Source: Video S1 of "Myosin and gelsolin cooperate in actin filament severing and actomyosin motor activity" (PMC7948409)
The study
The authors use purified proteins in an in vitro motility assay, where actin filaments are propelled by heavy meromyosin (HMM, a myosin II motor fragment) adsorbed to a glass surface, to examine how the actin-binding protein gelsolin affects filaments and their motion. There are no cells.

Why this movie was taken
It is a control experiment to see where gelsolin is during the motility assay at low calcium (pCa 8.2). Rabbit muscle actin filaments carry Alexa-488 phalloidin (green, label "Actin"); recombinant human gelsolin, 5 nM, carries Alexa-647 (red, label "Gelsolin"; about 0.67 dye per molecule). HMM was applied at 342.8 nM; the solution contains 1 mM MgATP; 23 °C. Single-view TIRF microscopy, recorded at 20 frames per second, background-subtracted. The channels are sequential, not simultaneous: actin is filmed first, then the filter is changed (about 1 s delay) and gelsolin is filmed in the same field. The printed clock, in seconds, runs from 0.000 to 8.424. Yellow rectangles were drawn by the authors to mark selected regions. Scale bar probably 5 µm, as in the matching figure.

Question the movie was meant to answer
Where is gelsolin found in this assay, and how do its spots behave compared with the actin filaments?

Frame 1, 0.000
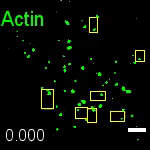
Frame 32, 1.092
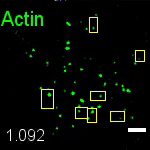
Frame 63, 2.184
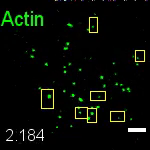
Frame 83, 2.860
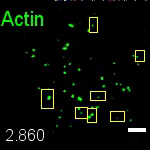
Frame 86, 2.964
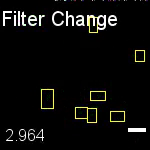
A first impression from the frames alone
Actin is short and slides about ten times slower than expected while staying attached. Seen: most filaments are about 1 µm or shorter, and mobile ones move at about 0.4 µm/s, with few escaping in 2.9 s. Established knowledge: muscle HMM at 1 mM ATP and room temperature usually moves actin at several µm/s, and very short filaments tend to detach. Slow speed combined with good retention suggests extra drag or tethers, such as inactive heads or gelsolin linking actin to the surface, rather than simply too few motors. Shearing or earlier severing could explain the short lengths.

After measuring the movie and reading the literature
Actin crawls far slower than the paper's speeds
In the paper's only movie, short actin filaments slide at about 0.4 µm/s, some twenty times slower than the paper's own gelsolin-free average, and the seven filaments marked as carrying gelsolin are no slower than the others, but the cause cannot be settled without a gelsolin-free movie in the same solution.

What cannot be shown comes first: there is one movie, one field, no gelsolin-free control in this solution and no ATP measurement. The slow sliding is seen; its cause is inferred.

The first reader described the motion correctly. Of 48 clear tracks, 34 slide, 9 are immobile and none exceeds 0.53 µm/s over its track. All 36 mobile tracks together have a median of 0.41 µm/s with SD 0.064. Motion is directed and not stage drift, since 112 of 120 gelsolin tracks stand still. Most filaments are no larger than the optical blur, so their true length is poorly known; the top rod is about 1.6 µm. 45 of 51 starting spots last the 2.9 s clip, a modest test of retention.

The paper's gelsolin-free average at this HMM concentration is about 8.4 µm/s. Scale and clock hold up: the published Fig 7E, with its own bar, gives about 0.4 µm/s by eye.

Gelsolin is a poor main cause. The authors find it on 37% of 282 filaments (55% corrected) and report that the others are not slowed. A fast group should therefore exist; 0 of 48 tracks belong to one, although synthetic spots at up to 8 µm/s are recovered 16-19 times of 20. The 7 boxed gelsolin carriers are no slower than 29 others, also after brightness correction. Tethers to surface gelsolin were tested directly: neither speed, immobility nor pauses relate to nearby static spots, but only 13 windows were close, so this is weak.

Inactive heads stay open: 8 of 34 mobile filaments pause at least once and 9 of 48 never move, although the speed peak is narrow. The photoprotective additives slow motility too, but the same group measured only about 25%.

My best guess, about 40%, is low usable ATP. On HMM, 0.05 mM ATP leaves filaments of about 0.7 µm that keep sliding, and the published constants give a speed I calculate as below 1 µm/s. Against it, the Methods state 1 mM ATP with regeneration, and low ATP alone does not predict pauses.

Fig 7 already shows the slow motion, without comment, and the authors already discuss tethers. I could not see the plots in Fig S4, which may give these speeds. What remains is a caution: this movie may not represent the conditions behind Fig 4. A gelsolin-free movie in the same solution with fresh ATP would decide.

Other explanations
1) Photoprotective additives and their solvent, about 20%. For: the authors say the mix reduces speed. Against: the same group measured only about 25% loss, with unchanged motile fraction, and blamed 2% DMSO. The size of the loss in this paper's Fig S4 could not be seen.
2) Inactive HMM heads, about 15%. For: 9 of 48 immobile, 8 of 34 mobile filaments pause; inactive heads are known obstacles. Against: the speed peak is narrow across filaments (SD 0.064).
3) Tethers to surface gelsolin, about 7%. Tested now: immobile filaments are not nearer static gelsolin (mean distance 1.33 vs 1.58 µm, p=0.71); speed is unrelated to distance (rho 0.14, p=0.44); windows within 0.4 µm of a static spot run at 0.38 vs 0.40 µm/s (13 vs 282 windows, p=0.86); 0 of 12 pauses occur there. Weak test: only 13 near windows, channels sequential, about a third of gelsolin unlabelled. 1 of 9 immobile filaments sits on a gelsolin spot. The authors also argue HMM holds actin about 50 nm up.
4) Gelsolin bound to the filaments, about 5% as main cause. The paper finds it on 37% of 282 filaments (55% corrected), says only those slow, and the loss for long filaments is about 24%. A fast gelsolin-free group is expected; 0 of 48 seen. Caveat: unboxed filaments can carry unseen gelsolin.
5) Clock or scale error, about 3%: spots are near diffraction size; the steps would need 4-7 ms frames instead of 50 ms and a 0.1 s filter change.
6) Other (photodamage etc.), about 10%. Short length and 23 °C are contributors only; the 1.6 µm rod is also slow.

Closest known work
Nearest: PMC4995457 (opened by passages): low ATP on HMM gives slow, short, continuously sliding filaments. Same triad; differs in no gelsolin, ATP lowered on purpose, 30 °C, methylcellulose.
PMC7948409 (source, opened): gelsolin slowing and the tether idea are both already there; the movie's many-fold gap from Fig 4 is not discussed.
PMC7806905 (opened by passages): same group and photoprotective chemistry, only about 25% slowing, attributed to DMSO.
PMC6494787 (opened by passages): inactive heads as obstacles on the same silanised glass.
PMC5524339, PMC3578877: seen in search only, not opened.
Left as new: only the mismatch between this one movie and the paper's Fig 4 speeds.

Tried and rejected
Stage drift (112 of 120 gelsolin tracks static, actin directions isotropic); duplicate frames (removed); missed fast filaments (injection, 16-19 of 20); 1-1.7 µm/s fragments (clock text); scale or clock error; boxed filaments slower (7 vs 29, no); slowing or stopping near static gelsolin (no, but only 13 near windows). My first draft said there was hardly any pausing: withdrawn, since 8 of 34 mobile filaments pause at least once. Brighter mobile spots are somewhat faster (rho 0.44, p=0.008), an ordinary trend far too small to fill the gap.

